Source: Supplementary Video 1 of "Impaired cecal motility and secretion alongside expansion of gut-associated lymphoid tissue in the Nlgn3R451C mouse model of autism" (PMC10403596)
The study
The authors examine the cecum, the pouch where small intestine meets colon, in adult male wild-type mice and mice carrying the autism-associated Nlgn3 R451C mutation, looking at movement, secretion, permeability and immune tissue.

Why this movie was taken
It illustrates the ex vivo motility assay. A freshly dissected cecum with attached ileum and proximal colon lies in an organ bath of warmed (36 °C), oxygenated saline, cannulated at three ends: the ileal end is connected to a saline reservoir, and the cecal tip and colon end to outflow tubes. A webcam films from directly above. There is no dye or fluorescent marker; the tissue simply appears pale on a dark background. Single view, no labels or scale bar. The ends are not labelled in the frames. The recording is described as real time, but frame interval and total duration are not given, and no clock is printed. Genotype is not stated; the text cites the movie for fresh preparations, before describing drug addition, so probably no drug is present.

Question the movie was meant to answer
Does the isolated cecum change shape or width over time, and if so where and in what pattern?

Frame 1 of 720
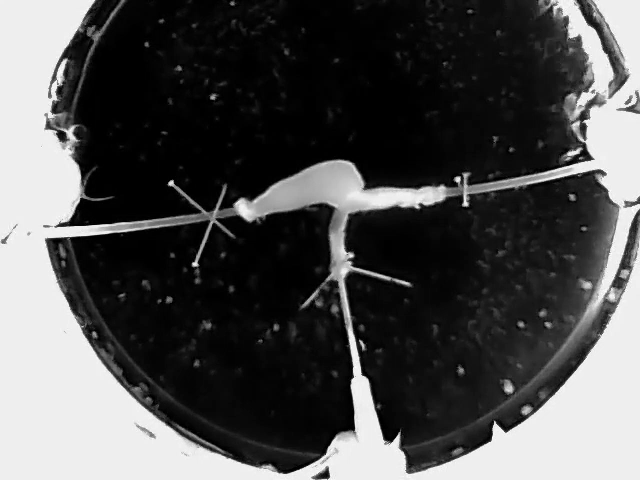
The cecum is a blind muscular pouch where ileal contents enter, are mixed and fermented by microbes, and leave for the colon. Its wall has circular smooth muscle, which narrows the lumen, and longitudinal muscle, which shortens it. Pacemaker interstitial cells of Cajal set rhythmic excitability in gut muscle, while the enteric neurons between the layers excite or relax it in sequence. Because this circuitry lies within the wall, the isolated organ can still move without brain or spinal input, provided it is warm, oxygenated and gently filled, since stretch is itself a stimulus. The assay asks whether and where this cecum contracts; Nlgn3, the gene mutated in the study's other mice, encodes a synaptic adhesion protein, so altered neural control is a plausible target.

The cecum now appears moderately filled and without a local constriction: its smooth outline is broadest near the junction and tapers to the tied tip. The narrower, more opaque limb continuing past the junction is probably proximal colon, its density suggesting a thicker or more contracted wall. The slender side limb is probably ileum, as its cannula differs from the two matching outflow tubes. One frame cannot separate resting tone from a pause between contractions.

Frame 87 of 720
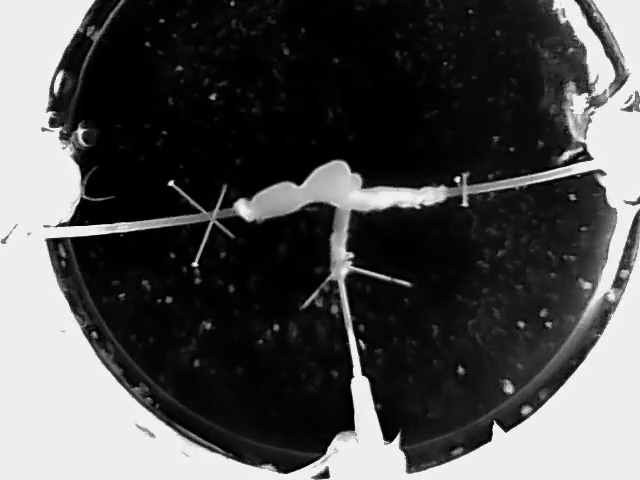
The cecum has begun contracting, so its smooth outline in the first frame was a relaxed or between-contraction state. A shallow dent is already present on the tip side of the body by about frame 21. It deepens as it moves toward the junction, reaching mid-body by about frame 79 after crossing nearly a quarter of the organ's length, and pinches the cecum into a tip-side pouch and a larger junction-side pouch. The calibre at its final site falls by about a third. The wall draws in mainly along the outer curvature. Circular muscle is probably being recruited in sequence along the body, through spread of enteric excitation or of pacemaker and muscle activity, so this contraction travels rather than staying in one place.

The tip-side pouch refills behind the advancing waist, as expected if muscle there has relaxed. The base is active too: a weak dent crosses its colon-facing flank around frames 35 to 55 and fades, then a stronger one sets off a lobe beside the presumed colon by 85. The base's second dent also creeps away from the colon, opposite to the waist, so the two probably have separate starting points. The presumed ileum and colon barely change, placing this activity mainly within the cecum.

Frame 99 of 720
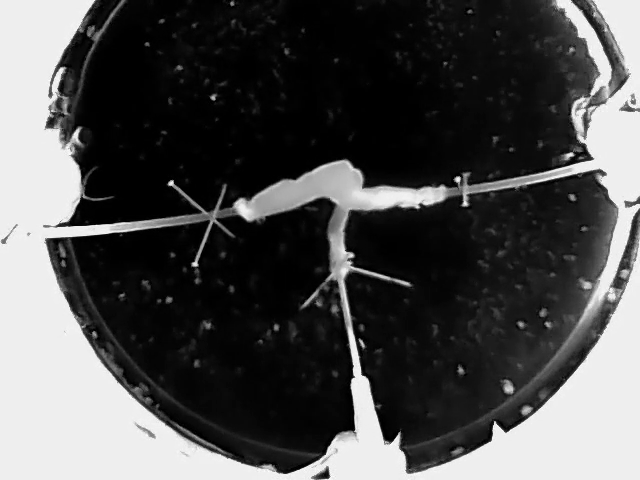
The cecal wall is letting go of its mid-body constriction, allowing the two pouches to merge into one continuous taper. The waist fades progressively from about frame 89, slipping back slightly toward the tip, and leaves only a faint dent by frame 99, so it opens much faster than it formed. Circular muscle there is probably relaxing as its calcium falls, either because excitatory drive ends or because inhibitory motor neurons release nitric oxide and purines; nothing here separates these.

Relaxation is not uniform. As the waist opens, the wall facing the presumed ileum draws inward just on the body side of the junction, while the base as a whole fills. Contraction has therefore not simply passed from the waist into the base; a separate band beside the junction is probably shortening as the mid-body relaxes. The small lobe beside the presumed colon is still just visible, though its notch is shallower. The presumed ileum bows at the same moment, perhaps pushed or tugged by the wall next to it, while the presumed colon widens slightly near the base.

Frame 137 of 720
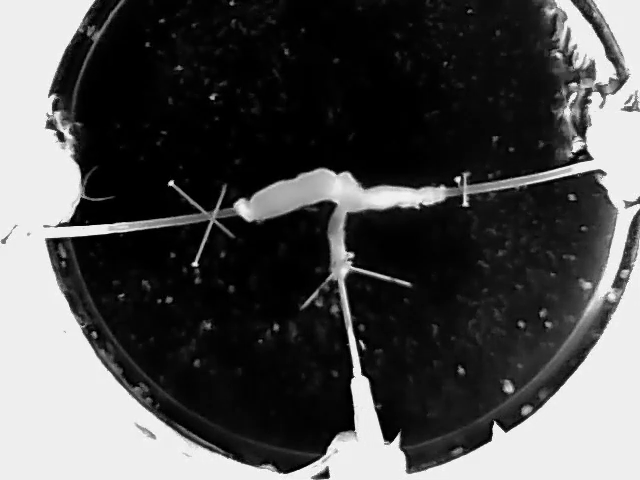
The cecum has shifted its contraction to its base, beside the junction. The earlier lobe beside the presumed colon first smooths out by about frame 101, and then a new cleft opens closer to the body near frame 109. It sharpens by 115 and drifts slightly toward the tip as it deepens. An opaque band soon crosses the full width of the base at the cleft, as expected if a ring of circular muscle is bunching and thickening the wall.

Meanwhile the mid-body loses most of its last dent and becomes a rounded sac, with its fullest point now on the tip side of the cleft. The base's silhouette shrinks by about a fifth while the body's grows by about half that amount. Fluid has probably been pushed from the base into the relaxed body, which would mix contents, and some has probably left by a cannula.

The cleft forms anew on the tip side of the earlier basal notch and moves away from the colon, so it is not the first waist continuing toward the junction. A separate basal site, recruited in turn, fits better. The presumed ileum straightens and bows again, and the presumed colon shows no constriction; next to the base it becomes slightly wider.

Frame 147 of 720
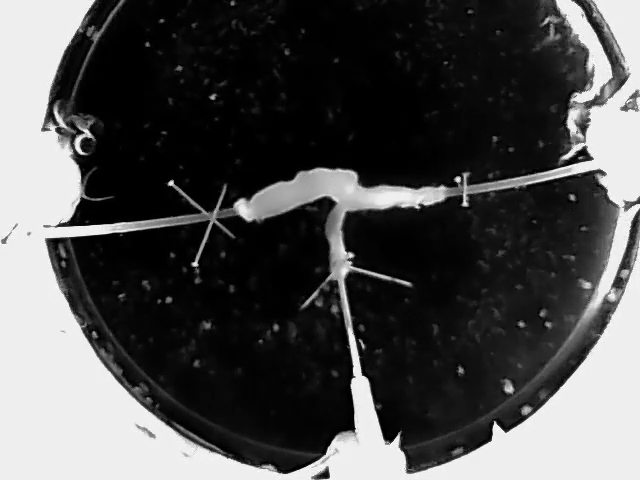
The cecal base is releasing its contraction and refilling. The cleft is still present at frame 140, has shallowed by 144 and is gone by 147, where the small lobe beside the presumed colon has merged into a broad base. The base also looks less opaque, as expected if its circular muscle is lengthening and the wall thinning. As at the mid-body earlier, release is faster than build-up.

The outer curvature of the mid-body now has a step that deepens and moves toward the tip, and the wall on its tip side looks flatter than the rounded sac of frame 137. Fluid has probably run back from the body into the reopened base. The step could be passive emptying or the start of another mid-body contraction; if the body also narrows there, the two regions would be working in turn.

The presumed colon does not constrict as the base relaxes. It is instead widest next to the base, about a tenth wider than before the cleft formed, so the contracting base has probably squeezed a little fluid into it. The presumed ileum now bows strongly, coinciding with the inward draw of the cecal wall beside it, so it is probably pushed or tugged by that wall.

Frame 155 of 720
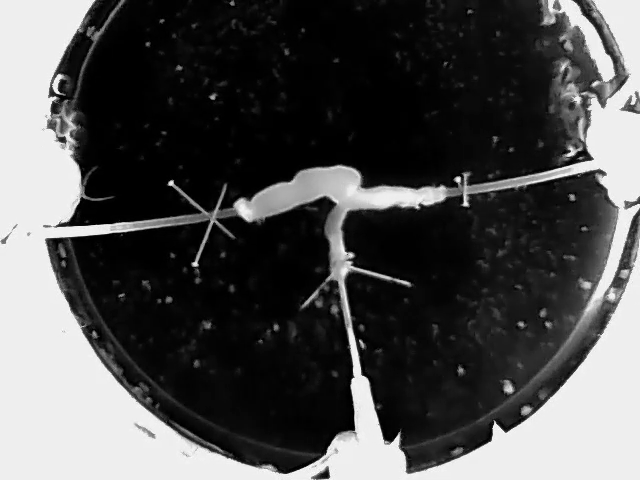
The cecal base keeps relaxing and filling after its contraction. Its uneven outer curvature rounds into a smooth dome that bulges slightly further outward and toward the presumed colon. This change is gradual compared with the quick release before it, as expected once circular muscle has let go and the wall is now mostly yielding to fluid pressure.

The step on the outer curvature of the mid-body sharpens and creeps toward the tip, and the body narrows slightly there. That modestly favours a new mid-body contraction, with excitation reaching the body after the base, and so an order from base to body. However, the swelling base alone could accentuate the step, and no true waist has formed. Fluid has probably continued to move from the body into the base, although inflow from the reservoir could contribute.

The presumed ileum reaches its strongest bend so far, even though the base is now full. The cecal wall beside its insertion is drawn in at this moment, so the bend probably follows that local wall or the ileum's own muscle rather than overall basal size. The presumed colon loses its slight widening next to the base.

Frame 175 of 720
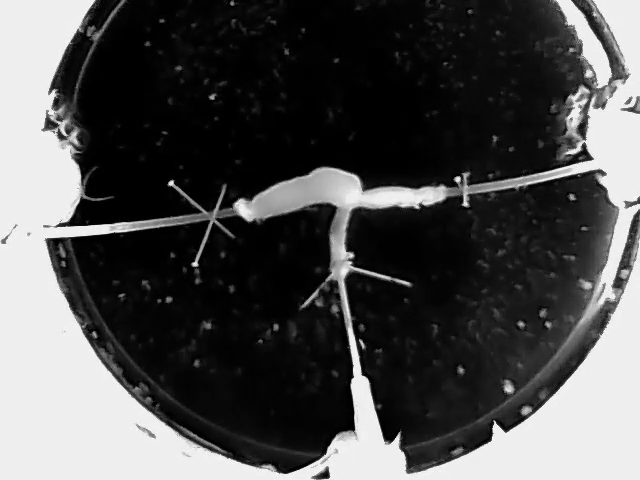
The cecum completes a weak mid-body contraction and reopens its body. The step stays sharp through about frame 165, when the calibre at the step is nearly a fifth smaller than at frame 131, and the tip-side body narrows with it. A swollen base alone would not narrow the body, so circular muscle there was probably shortening, after the base, as the last note suspected. The step then fades quickly and is gone by 171, leaving the body fuller.

The base, meanwhile, loses its bulge next to the presumed colon: its broad dome becomes a slope, and the fullest point shifts toward the tip. By 175 a new shallow step has appeared where the body meets the base. Fluid has probably spread back into the body, through passive redistribution or a rise in circular muscle tone at the base. Similar flattening preceded the earlier basal cleft, but no basal notch has formed yet.

The presumed ileum straightens as the wall beside it relaxes, while the presumed colon keeps its calibre. The cecum's silhouette is now about a tenth smaller than at the start, suggesting that more fluid has left than entered.

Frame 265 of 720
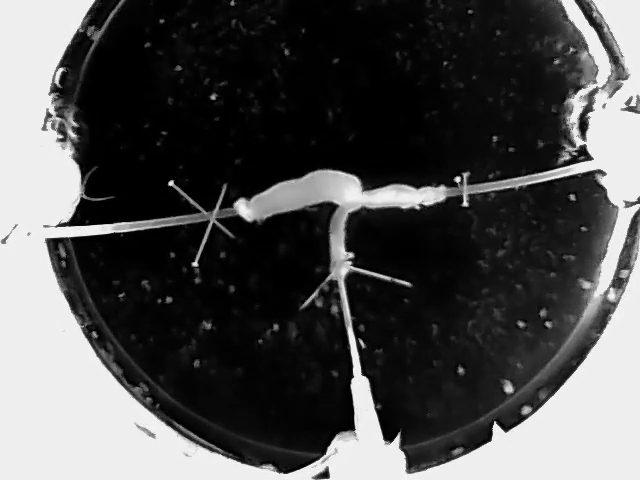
The cecum is contracting rhythmically, with two more cycles here. The base is stepped by frame 190 while a dent in the mid-body also deepens, so by about 195 to 205 the organ is divided into a tip-side pouch, a middle lobe and a small lobe beside the presumed colon. Both constrictions are gone by 220. The base then narrows as the body swells, carries a small lobe near 249 with little mid-body dent, and has partly reopened by 265, so matching end states hide these cycles.

The cecal wall beside the ileum has now drawn in near frames 99, 150, 197 and 247, roughly every 48 frames, and the tip-side body narrows about 10 to 20 frames later each time. A repeating interval fits interstitial-cell pacing or recurrent enteric bursts, and the order suggests spread from the junction toward the tip, although displaced fluid also shapes the body. Fluid is probably shuttled between base and body.

The presumed ileum bows at about 199 and 247, in step with the wall beside it. The presumed colon widens near the base around 200, then its middle swells by about a sixth from 235 to 267, so it has probably received fluid from the cecum.

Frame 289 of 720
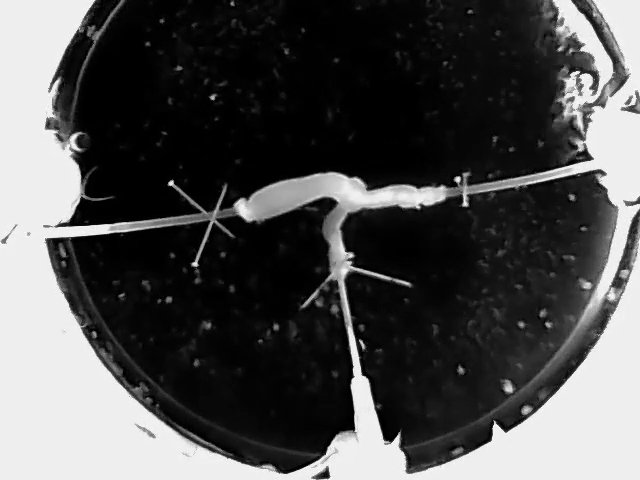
The cecal base is contracting again, another cycle at the site that has already narrowed repeatedly. Its dome flattens gradually through frame 277, a shoulder appears around 281 to 285, and by 289 the outer curvature is stepped, leaving a small lobe beside the presumed colon. Circular muscle is probably shortening there, while the body swells and stays smooth, accepting displaced fluid. No mid-body waist comes first, which further supports a start at the base over a wave arriving from the tip.

This contraction comes on time: the wall beside the junction narrows about 42 frames after the previous cycle, close to the earlier spacing of about 48. The rhythm is therefore fairly regular, although the outline differs from cycle to cycle. Interstitial-cell pacing modulated by neurons fits well, but regularly recurring enteric bursts or stretch on refilling remain possible.

The presumed ileum bends more sharply than in any earlier cycle as the base narrows. A pull along its length would straighten it, so the reshaping base more likely pushes it toward its fixed cannula, or the ileum contracts along one side. The presumed colon forms a narrower neck beside the cecum while its middle stays swollen with a less opaque centre, so it is probably holding fluid beyond a band of local tone.

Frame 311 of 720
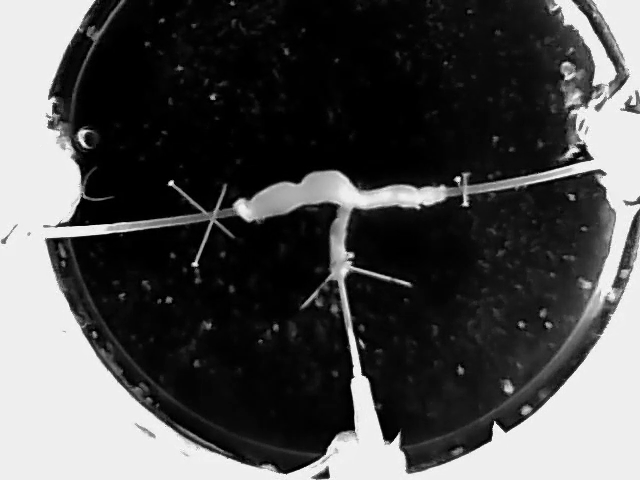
The cecum has passed activity from its base back to the mid-body. A step appears on the outer curvature where the body meets the base by about frame 297, while the small lobe beside the presumed colon is still present; the lobe merges away only by about 305. The step then deepens into a distinct notch and shifts slightly toward the tip by 311, with the calibre there falling by more than a tenth from about 291. Circular muscle is probably shortening at the notch, following the base as in the previous cycles, which supports spread from the junction toward the tip.

The base does not refill as it did earlier. Fluid gathers in a dome next to the notch, while the flank beside the presumed colon stays low and sloping, so the base's silhouette continues to shrink. The whole cecum now covers about a fifth less area than at the start, suggesting that repeated contractions have emptied it faster than the reservoir refills it.

The presumed ileum straightens as the wall beside it relaxes, though its own muscle could also have relaxed. The presumed colon keeps its swollen middle and narrowed neck.

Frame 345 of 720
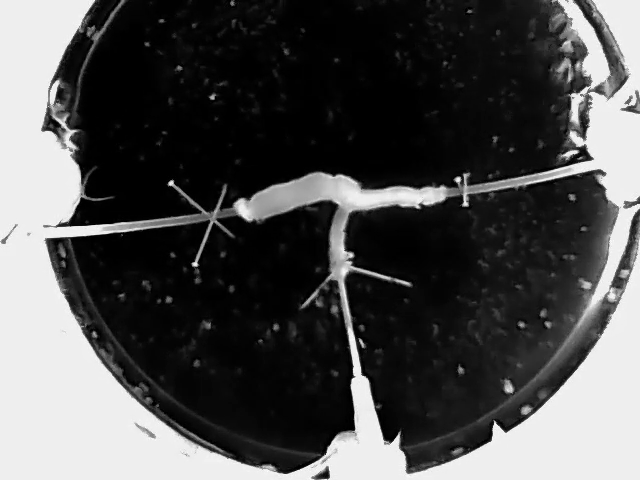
The cecum completes a strong mid-body contraction, then narrows at its base again. The notch deepens until about frame 315 to 323, when the mid-body is as narrow as in the first contraction, although the dent in the outer curvature is shallower because the neighbouring base is less full. Circular muscle was clearly able to close the body to the same calibre again. The base is now at its smallest so far, so the cecum as a whole holds less fluid. The notch softens from about 329 and is nearly gone by 339, leaving a fuller body.

As the body opens, the wall beside the ileum draws in around 335, about 46 frames after the previous cycle, and the presumed ileum bends in step with it. A small cleft appears in the middle of the base by 341 to 345. Rising circular tone at the base probably drives both changes, with fluid running back into the relaxed body. The regular order from base to body continues, so another delayed mid-body narrowing would fit the rhythm.

The presumed colon also changes: its swollen middle begins to narrow and its less opaque centre is filled in by about 345. Its muscle has probably started to contract and expel fluid toward the outflow tube.

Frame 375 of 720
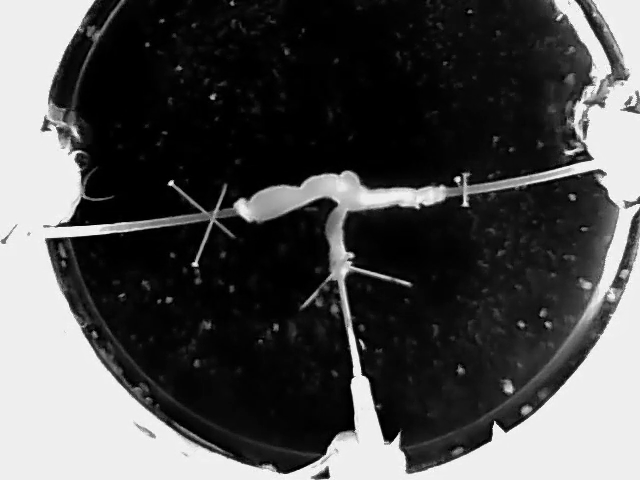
The cecum is now contracting at its mid-body and base together, dividing into a tip-side pouch, a middle lobe and a small lobe beside the presumed colon. The cleft seen in the middle of the base at frame 345 fades by about 355. A mid-body dent grows from about 349, and a new basal notch forms nearer the colon by 355 to 359. Both deepen through about 367, and the body becomes narrower than in either earlier deep waist. Circular muscle is probably shortening in two bands, with the relaxed wall between them holding displaced fluid, a segmenting pattern that would mix contents.

This resembles the contractions near frames 87 and 195 to 205. The basal notch creeps toward the tip and the mid-body dent slightly toward the junction, so this episode is not one wave passing along the organ. Shared excitatory drive could recruit both sites, though two coupled rhythms with a delay could also bring them into overlap.

The wall beside the ileum draws in again near 375, about 40 frames after the last cycle, and the presumed ileum bends with it. The presumed colon narrows through its middle and becomes uniformly opaque, which fits contraction after it released its fluid.

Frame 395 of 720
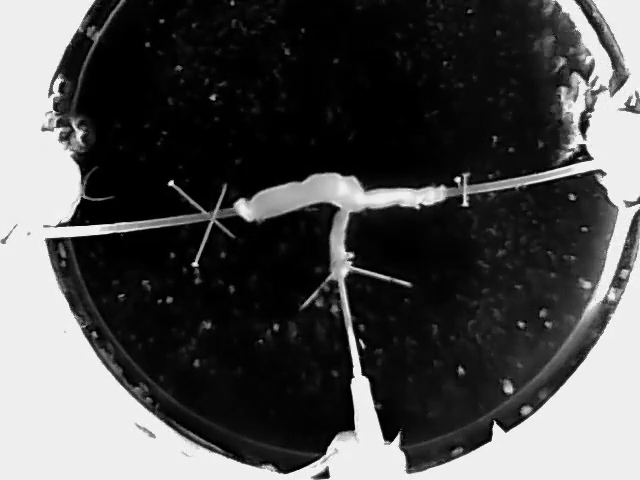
The cecum is releasing both contractions, though incompletely. The mid-body waist shallows from about frame 375 and shifts slightly toward the junction, widening by about a quarter by 395 but leaving a clear step. The small lobe beside the presumed colon persists, and the opaque band beside it still marks shortened wall at 395. Release is slower here than after the first waist or the basal cleft near 137. Circular muscle at both sites therefore probably keeps some tone, or there is too little fluid pressure to push the wall open.

The second explanation is plausible because the base has not refilled: its silhouette remains about a third smaller than at the start, and that of the whole cecum about a fifth smaller. The reservoir has apparently not yet replaced what the contractions expelled. Slow release leaves the outline uneven, so the remaining step does not establish a new contraction.

The presumed ileum straightens as the wall beside it relaxes, again linking its bend to that wall. The presumed colon is slimmer than at the start, by about a tenth in places, and slightly wavy, perhaps from weak local tone or emptying, without a clear travelling constriction.

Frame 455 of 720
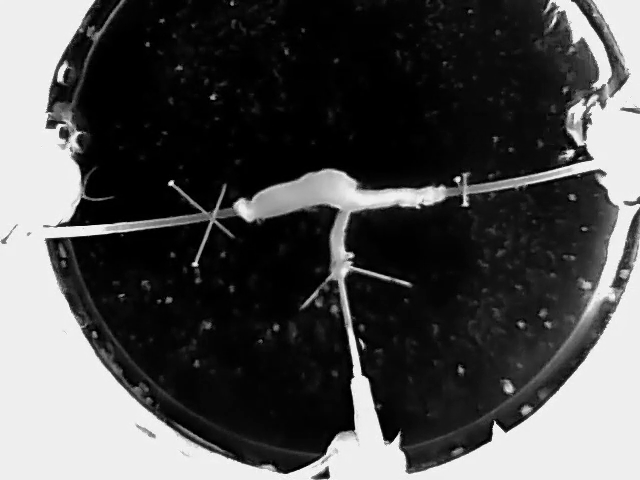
The cecum enters a comparatively quiet phase and slowly refills. The lobe beside the presumed colon flattens from about frame 403 to 415, leaving a small shoulder, and the opaque band next to it fades, as expected if the last shortened circular muscle is lengthening and the wall is thinning. The base grows by about a tenth but is still far smaller than at the start.

The step in the body's outer curvature persists as a shallow dent, slightly deeper near 417, then softens by 455 as the tip-side body fills out. It therefore never became a deep waist; weak muscle tone or passive shaping by the filling base would both explain it. Fluid is probably entering from the reservoir and spreading into the body.

The strong cycle has stopped. The wall beside the junction narrowed roughly every 46 frames from about 100 to 377, so a further strong contraction was due near 420 and did not come; the presumed ileum likewise stays nearly straight. Because the cecum has been partly emptied, weaker stretch could have lowered its drive, but reduced enteric excitability or stronger inhibition could do the same. The presumed ileum and colon show no clear constriction.

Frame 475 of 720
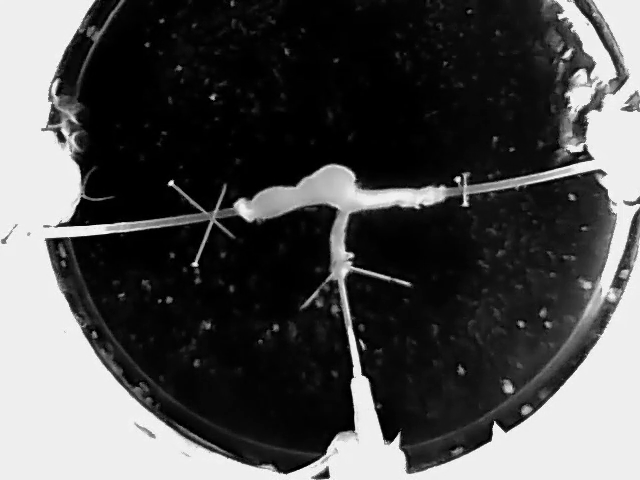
The cecum ends its quiet phase with a new mid-body contraction, while its base takes up fluid. The outer curvature is still nearly smooth around frame 462, steps inward by 467, and by 475 forms a distinct notch between a rounded tip-side pouch and a bulging basal dome. A swollen base alone could make a step, but it would not readily explain a body that narrows by about a quarter at the notch. Circular muscle is therefore probably shortening in a local band and displacing fluid into the compliant base, whose silhouette grows by about a tenth.

This notch builds several times faster than the first waist did and already matches it in calibre, although the dent is shallower because the base stands less high. It also forms at mid-body, without the gradual approach from the tip seen in the first contraction and without a strong basal contraction before it. The mid-body site therefore does not need the base to contract first. That fits two partly independent excitable sites, although shared enteric drive could still recruit both. The presumed ileum and colon show no clear constriction, so activity remains cecal.

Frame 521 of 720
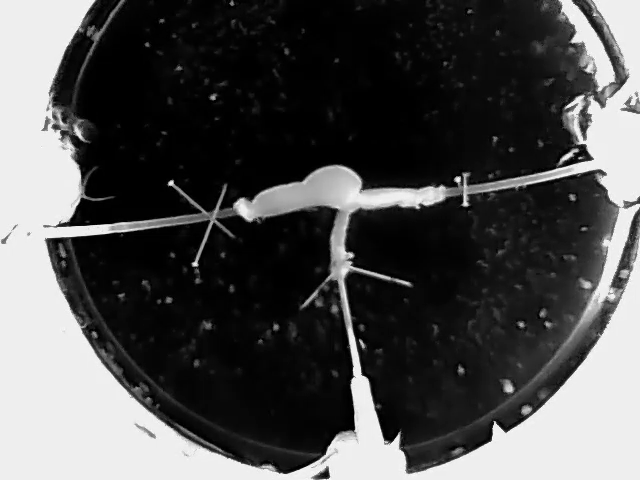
The cecum carries its mid-body contraction to a peak and then releases it. By about frames 489 to 497 the notch is the deepest and the body the narrowest so far, and its low point has moved slightly toward the junction. The base is confined to a steep, rounded knob, while the wall on the tip side flattens. Circular muscle is probably recruited nearer the junction as fluid presses into the compliant base. This short shift makes local spread plausible, but a swelling base could also move the apparent edge, so it is not clear propagation.

The base is not entirely silent: a small shoulder stands beside the presumed colon around 487 to 497 and smooths out by about 509, and the presumed ileum bows faintly. A weak basal contraction probably accompanied the strong mid-body one.

From about 506 to 521 the knob broadens into a full dome overhanging the presumed colon, and the tip-side body fills. Fluid is probably spreading back from the base, with reservoir inflow also contributing, because the whole silhouette grows slightly. A step remains, as after earlier releases, so some tone may persist. The presumed ileum and colon show no clear constriction.

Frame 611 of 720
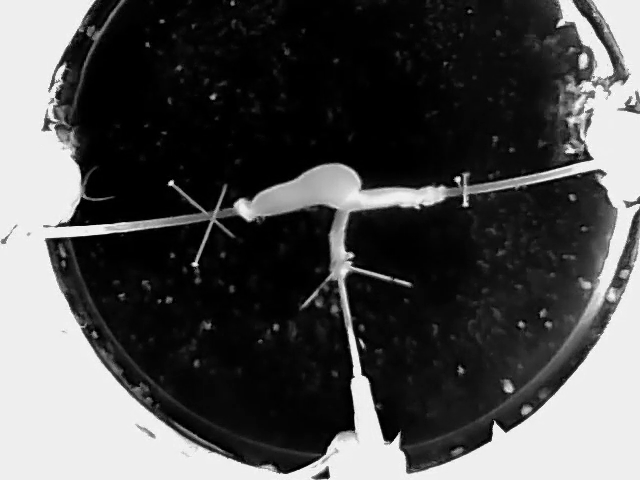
The cecum stops contracting visibly and refills. The step left at frame 521 shallows through about 551 to 571, leaving a gentle concavity between body and base that then barely changes. The base meanwhile swells steadily, by about a tenth by 611, and the whole cecum by about 6 percent. This slow final fade suggests residual circular muscle tone subsiding while saline enters from the reservoir faster than it leaves.

The base has now gone over 220 frames without strong narrowing, nearly five times the earlier cycle length, apart from the faint shoulder during the last mid-body contraction. Lower excitatory drive or sustained inhibitory neural input could silence the muscle, as could gradual run-down of the preparation. Reduced stretch after emptying could also contribute, since the base is still about a tenth smaller than at the start, but it becomes less convincing as the organ refills without resuming. The steady expansion also shows what the earlier contractions were doing: while they continued, the cecum shrank overall, and once they stop it fills. The presumed ileum and colon show no clear constriction.

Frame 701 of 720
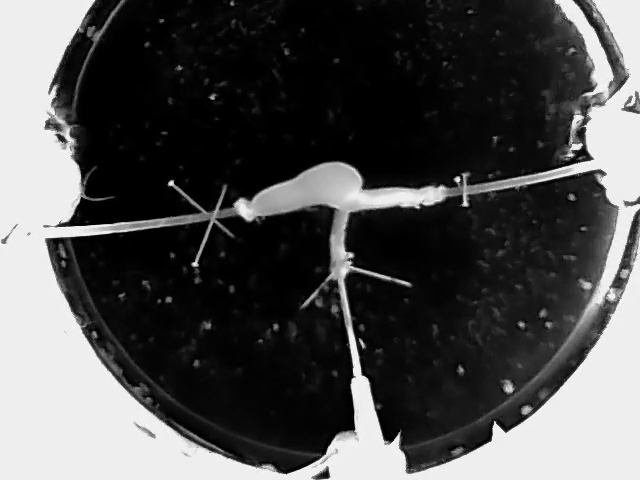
The cecum stays quiet but keeps filling, with neither its mid-body nor its base forming a constriction. The base expands by about another 5 percent by 701, bringing the whole organ almost back to its starting size, while the gentle concavity between body and base hardly changes. The silent wall is therefore relaxed and yielding rather than held in sustained contraction, probably because its circular muscle is staying below the threshold for strong shortening.

The base has now gone more than 320 frames without strong narrowing, about seven of its earlier cycles. Each earlier contraction took tens of frames to build and release, so a similar one would not have been missed. Refilling close to the initial size without a contraction makes reduced stretch an unlikely sole cause of the pause. Without a resumption, the movie cannot separate a normal pause, set by weak excitatory or strong inhibitory enteric drive, from gradual run-down.

The presumed ileum stays nearly straight, with only a faint sway, as expected with no strong basal contraction to displace it. The presumed colon shows no clear constriction.

